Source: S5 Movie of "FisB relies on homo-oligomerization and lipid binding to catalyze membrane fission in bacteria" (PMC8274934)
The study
The authors examine how FisB, a protein needed for the last membrane fission step of spore formation in Bacillus subtilis, reaches its site of action. One factor they test is the cell wall synthesis machinery, by imaging fluorescent proteins in cells with and without fosfomycin, a drug that blocks wall synthesis.

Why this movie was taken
It is the untreated (no fosfomycin) GFP-Mbl recording; companion movies show GFP-Mbl with the drug, and GFP-FisB with and without it. Mbl is an MreB-like bacterial actin homologue linked to cell wall synthesis. Strain BDR2061 was grown in CH medium, GFP-Mbl was induced with 10 mM xylose for 30 min, and cells were washed and placed on a 2% PBS agarose pad. There is a single greyscale panel; bright signal is GFP-Mbl, with no membrane stain. TIRF imaging, which shows only the cell surface nearest the coverslip, 488 nm excitation, 50 ms exposure, 1 frame/s, 20 frames, no printed clock. Scale bar 5 µm.

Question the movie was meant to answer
How is GFP-Mbl distributed in untreated cells, and how, if at all, does its signal change position over time?

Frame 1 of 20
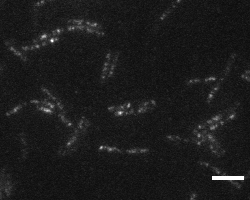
Mbl, an actin homologue, assembles in *Bacillus subtilis* as short filaments on the inner face of the plasma membrane. From other work, these filaments lie roughly across the rod's long axis and associate with the elongation machinery: membrane proteins, the glycosyltransferase RodA and penicillin-binding proteins that insert new peptidoglycan into the side wall. Also from other work, wall insertion itself drives the complexes around the circumference, so Mbl movement reports active synthesis. Fosfomycin blocks MurA, starving the machinery of precursor. This untreated recording sets the baseline against which the drug, and then FisB's dependence on wall synthesis, can be judged.

At this moment GFP-Mbl is assembled in many discrete patches at the cell surface rather than spread evenly through the membrane. They are spaced along the rods at submicron intervals and differ in brightness, probably because they hold different amounts of Mbl. Some rods show patches in two parallel rows, which could be two sides of one cell or neighbours lying together; without a membrane stain I cannot tell. The gap within the end-to-end pair near the lower centre probably marks a septum or adjoining poles, where MreB-family proteins are typically sparse. One frame cannot show whether the patches move; the following seconds will test that.

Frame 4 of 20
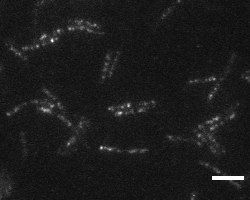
Mbl stays assembled in the same surface patches over these three seconds, with small local changes and no wholesale rearrangement. The brightest patch in the long upper chain keeps its place, as do most of its neighbours, so these are lasting assemblies at the membrane rather than freely diffusing molecules, which would blur or scatter within a second.

A few sites do change. In the rod at far left, Mbl signal in the outer patch rises by roughly half while its inner neighbour weakens. In the short rod at right, the gap between two groups of Mbl patches gains a little signal but is still much dimmer than either group. At the right end of the upper chain, a compact patch has become a fainter streak. Filaments sliding around the circumference, into or out of the thin illuminated layer, could produce this, but so could subunit exchange or, for the dim signals, noise.

In other *B. subtilis* studies, MreB-family filaments move at tens of nanometres per second (about 55 nm/s in rich medium, PMC5467245), only 0.1 to 0.2 µm in this time. The apparent stillness therefore does not argue against active wall synthesis; a longer interval is needed.

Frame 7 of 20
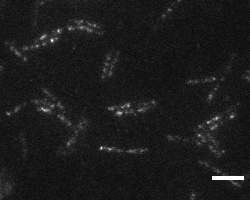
Mbl remains held in long-lived membrane assemblies, while individual assemblies behave differently. In the rod at the upper edge, a new compact Mbl patch appears at a site that was nearly dark and brightens with each second, three times as bright by the end. Such steady growth is not noise: a filament is either assembling there or beginning to slide onto the illuminated face of the cell. By contrast, the brightest patch in the long upper chain is still in place after six seconds. Filaments moving at the speeds reported elsewhere should by now have shifted a few tenths of a micron, so this one is probably slow or paused.

Elsewhere the changes are smaller. In the isolated double row at centre, the patches look less neatly aligned, but in such dim patches noise remains possible. In the short rod at right, the gap keeps the little signal it had gained while the group at one end begins to dim.

The double rows, about 1 µm apart, are more likely two neighbouring cells than two sides of one, because single rods show one narrow row.

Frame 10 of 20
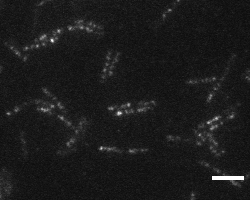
Mbl filaments now show the movement expected of the elongation machinery. The new patch in the rod at the upper edge keeps brightening and its centre shifts across the cell width, about 0.2 µm in the five seconds since it became distinct, with little shift along the cell. At the right end of the upper chain, an Mbl patch that has been creeping toward the parallel row, by about 0.1 µm in all, dims as it goes, and the two rows become less distinct. Movement across the cell with gain at entry and loss at exit fits filaments sliding around the circumference through the thin illuminated strip. The drive is probably wall insertion, as known from other work; the movie does not report it.

Other assemblies stay put. In the paired rows at centre, one patch that was elongated has become more compact and somewhat brighter. In the lower end-to-end pair, the bright outer-end patch only flickers, while the patch just inside it dims. Opposite changes in different cells argue against bleaching or focus drift alone. The upper chain's brightest patch still holds its place after nine seconds, so it is more convincingly slow or paused. In the short rod at right, signal in the gap rises further as the group at one end dims.

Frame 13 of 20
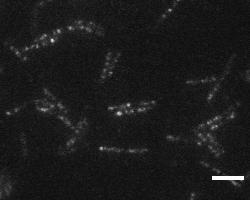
Mbl is turning over or moving within individual assemblies while the overall pattern along each cell persists. In the rod at the upper edge, the patch that has been crossing the cell reaches its greatest brightness, now displaced by about 0.2 µm across the width since it appeared, as expected for a filament well inside the illuminated strip. In the short rod at right, Mbl now fills the former gap with a patch as bright as its neighbours, built up gradually over about ten seconds, so this is a lasting gain rather than flicker. In the paired rows at right, a bright elongated Mbl assembly loses intensity and now reads as separate, weaker patches, with its brightest end fading only in the last second. At the right end of the upper chain, the outer patch falls to less than half its starting signal while a neighbour holds steady. Filaments sliding around the circumference explain these best together; subunit exchange or slight defocus may contribute, and bleaching may add to the losses but not to the gains.

The brightest patch in the upper chain has not visibly moved in twelve seconds. Over the same time a moving filament covers several tenths of a micron, so this assembly is probably paused or not coupled to active wall synthesis. Its stillness cannot speak for the dimmer patches.

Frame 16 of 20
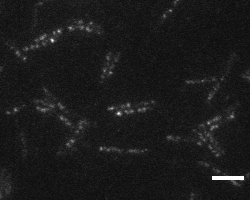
Mbl keeps its overall pattern for another three seconds while the amount detected in each assembly rises and falls independently. The crossing patch in the rod at the upper edge starts to dim as it nears the far side, having moved about 0.3 µm across the width in eleven seconds, roughly 25 nm/s, with very little shift along the cell. That is within the range reported for circumferential Mbl motion. In the short rod at far left, the outer patch weakens as its inner neighbour strengthens. They lie over 1 µm apart, too far for a filament at these speeds to cross, so this is probably two separate changes, through subunit exchange or sliding around the circumference, rather than one patch travelling along the cell. The outer-end patch of the lower pair fades stepwise; its centre has crept slowly across the cell since the start, by under 0.2 µm, so it too may be sliding out of the strip.

Two losses I noted earlier have not reversed. At the right end of the upper chain the outer patch stays lost, and the patch that stands out there now is its inner neighbour. The assembly in the right paired rows stays dim. These are lasting removals from the strip, not flicker. The chain's brightest patch remains fixed after fifteen seconds, and the compact bright patch in the central paired rows persists, so paused and moving assemblies coexist.

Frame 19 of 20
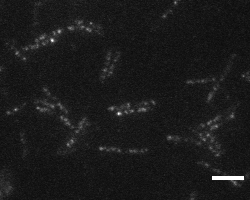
Mbl keeps assemblies along every rod, but their members are being replaced. In the rod at the upper edge, the patch that crossed the cell fades almost to background, about 14 seconds after it appeared, while another Mbl patch sharpens farther along the same cell. One filament has probably left the illuminated strip as another entered it. In the isolated double row at centre, patches become fainter and less sharply separated over the last two seconds. One of its patches has already faded to about a third of its earlier signal, a slow loss that began around the middle of the recording. Filaments sliding out of the strip, or subunit exchange, are probable causes; bleaching or local defocus could add to the loss.

The brightest patches in the upper chain and the central paired rows hold their places, the first now for eighteen seconds. In that time a filament moving like the one at the upper edge would cover roughly half a micron, enough to cross much of the thin strip of membrane that TIRF illuminates. Sites that look stable but dim may therefore be occupied by successive filaments. In the far-left rod the inner patch remains brighter than the outer, so that reversal has lasted several seconds and was not flicker.

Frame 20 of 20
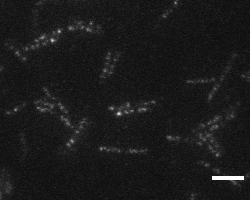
Mbl ends the recording as it began, in discrete membrane assemblies along each rod, though many patches are no longer those that were there at the start, and the last second brings only local fluctuation. In the right-hand group, a compact patch at the outer end becomes faint and diffuse while one at the lower end sharpens. At the speeds known for these filaments, one would slide only tens of nanometres in a second, so noise, slight defocus or subunit exchange explains these changes better than travel. In the isolated double row, patches are still distinguishable, so the last fading there was partly flicker, but its earlier lost patch has not returned.

Over nineteen seconds no isolated Mbl patch travels along its cell, and the upper chain's brightest patch stays put to within about 0.1 µm. Where a patch stood alone, in the rod at the upper edge, Mbl crossed the cell width at about 25 nm/s, brightening as it entered the illuminated strip and fading as it left. Circumferential motion of this kind probably underlies other slow gains and losses in the crowded rows, where single filaments cannot be separated. That wall synthesis drives it is known from other work; comparison with the fosfomycin recording would test it here.

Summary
Mbl, an actin homologue, forms short membrane-bound filaments in *B. subtilis*. From other work, these associate with the elongation machinery and move around the circumference, driven by peptidoglycan insertion into the side wall.

Over 19 seconds, Mbl stays in discrete surface patches along each rod, but the pattern is steadily remade: its similarity to the starting pattern falls from a correlation of 0.95 after one second to 0.70 after nineteen. In the rod at the upper edge, a patch appears at about 4 s, crosses roughly 0.3 µm of the cell width at about 25 nm/s, is brightest near 12 s and is almost gone by 18 s, while another patch sharpens farther along. At the right end of the upper chain, a patch creeps across the width as it fades between 5 and 12 s and does not return. In the short rod at right, a gap fills gradually, mainly from 8 to 12 s, and stays filled while the group at one end dims by more than half. The outer-end patch of the lower pair fades slowly from about 11 s.

Other assemblies persist. The brightest patch in the upper chain holds its place from 0 to 19 s. A bright one in the central paired rows becomes more compact and also persists, its centre shifting by about 0.2 µm. Overall signal drops by about a fifth, so bleaching or slight defocus adds to the losses but not to the gains.

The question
The movie answers the question. GFP-Mbl lies in discrete patches of unequal brightness along the rods, as frames 1, 7, 13, 16 and 20 all show. Its signal changes position: where patches are well separated, Mbl moves across the cell width, most clearly in the upper-edge rod (frames 5 to 18), and no isolated patch travels along its cell. In crowded rows single filaments cannot be separated, and small shifts of a patch's centre there may come from neighbours changing brightness. Not all Mbl moves, since the brightest patch is fixed through frame 20.

In the companion fosfomycin recording, the patches hardly change: the pattern correlation is still 0.96 after nineteen seconds, and tracked patches stay in place. This supports the reading that the movement here depends on wall synthesis, though two single recordings are a limited comparison.

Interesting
1. A fixed, bright Mbl patch coexists with moving ones. In other *B. subtilis* work only a fraction of MreB-family patches moves in a directed way, and constrained ones may be stalled or waiting for partners (PMC5467245). The fixed patch here may be of that kind, or a cluster produced by induced expression. I am confident it stays put, but unsure why. Tracking with a functional fusion at native level, alongside labelled RodA, would test this.

2. Mbl fills a gap within the short right rod over about ten seconds, and the filling lasts. Filaments may have slid into the illuminated strip, or assembled there; no clear sideways shift shows which. I am confident of the filling and unsure of the cause. Faster imaging with single-molecule labelling would separate sliding from exchange.

3. The clearest crossing, about 25 nm/s, is roughly half the 55 nm/s reported in rich LB medium, where speed nearly doubles relative to poor medium (PMC5467245). The pad is made with PBS, which supplies no nutrients, so precursor supply may have slowed the filaments. This is a guess from very few tracks; temperature could matter too. Measuring filament speeds on PBS and CH pads, with a fluorescent D-amino acid to report wall synthesis, would test it.

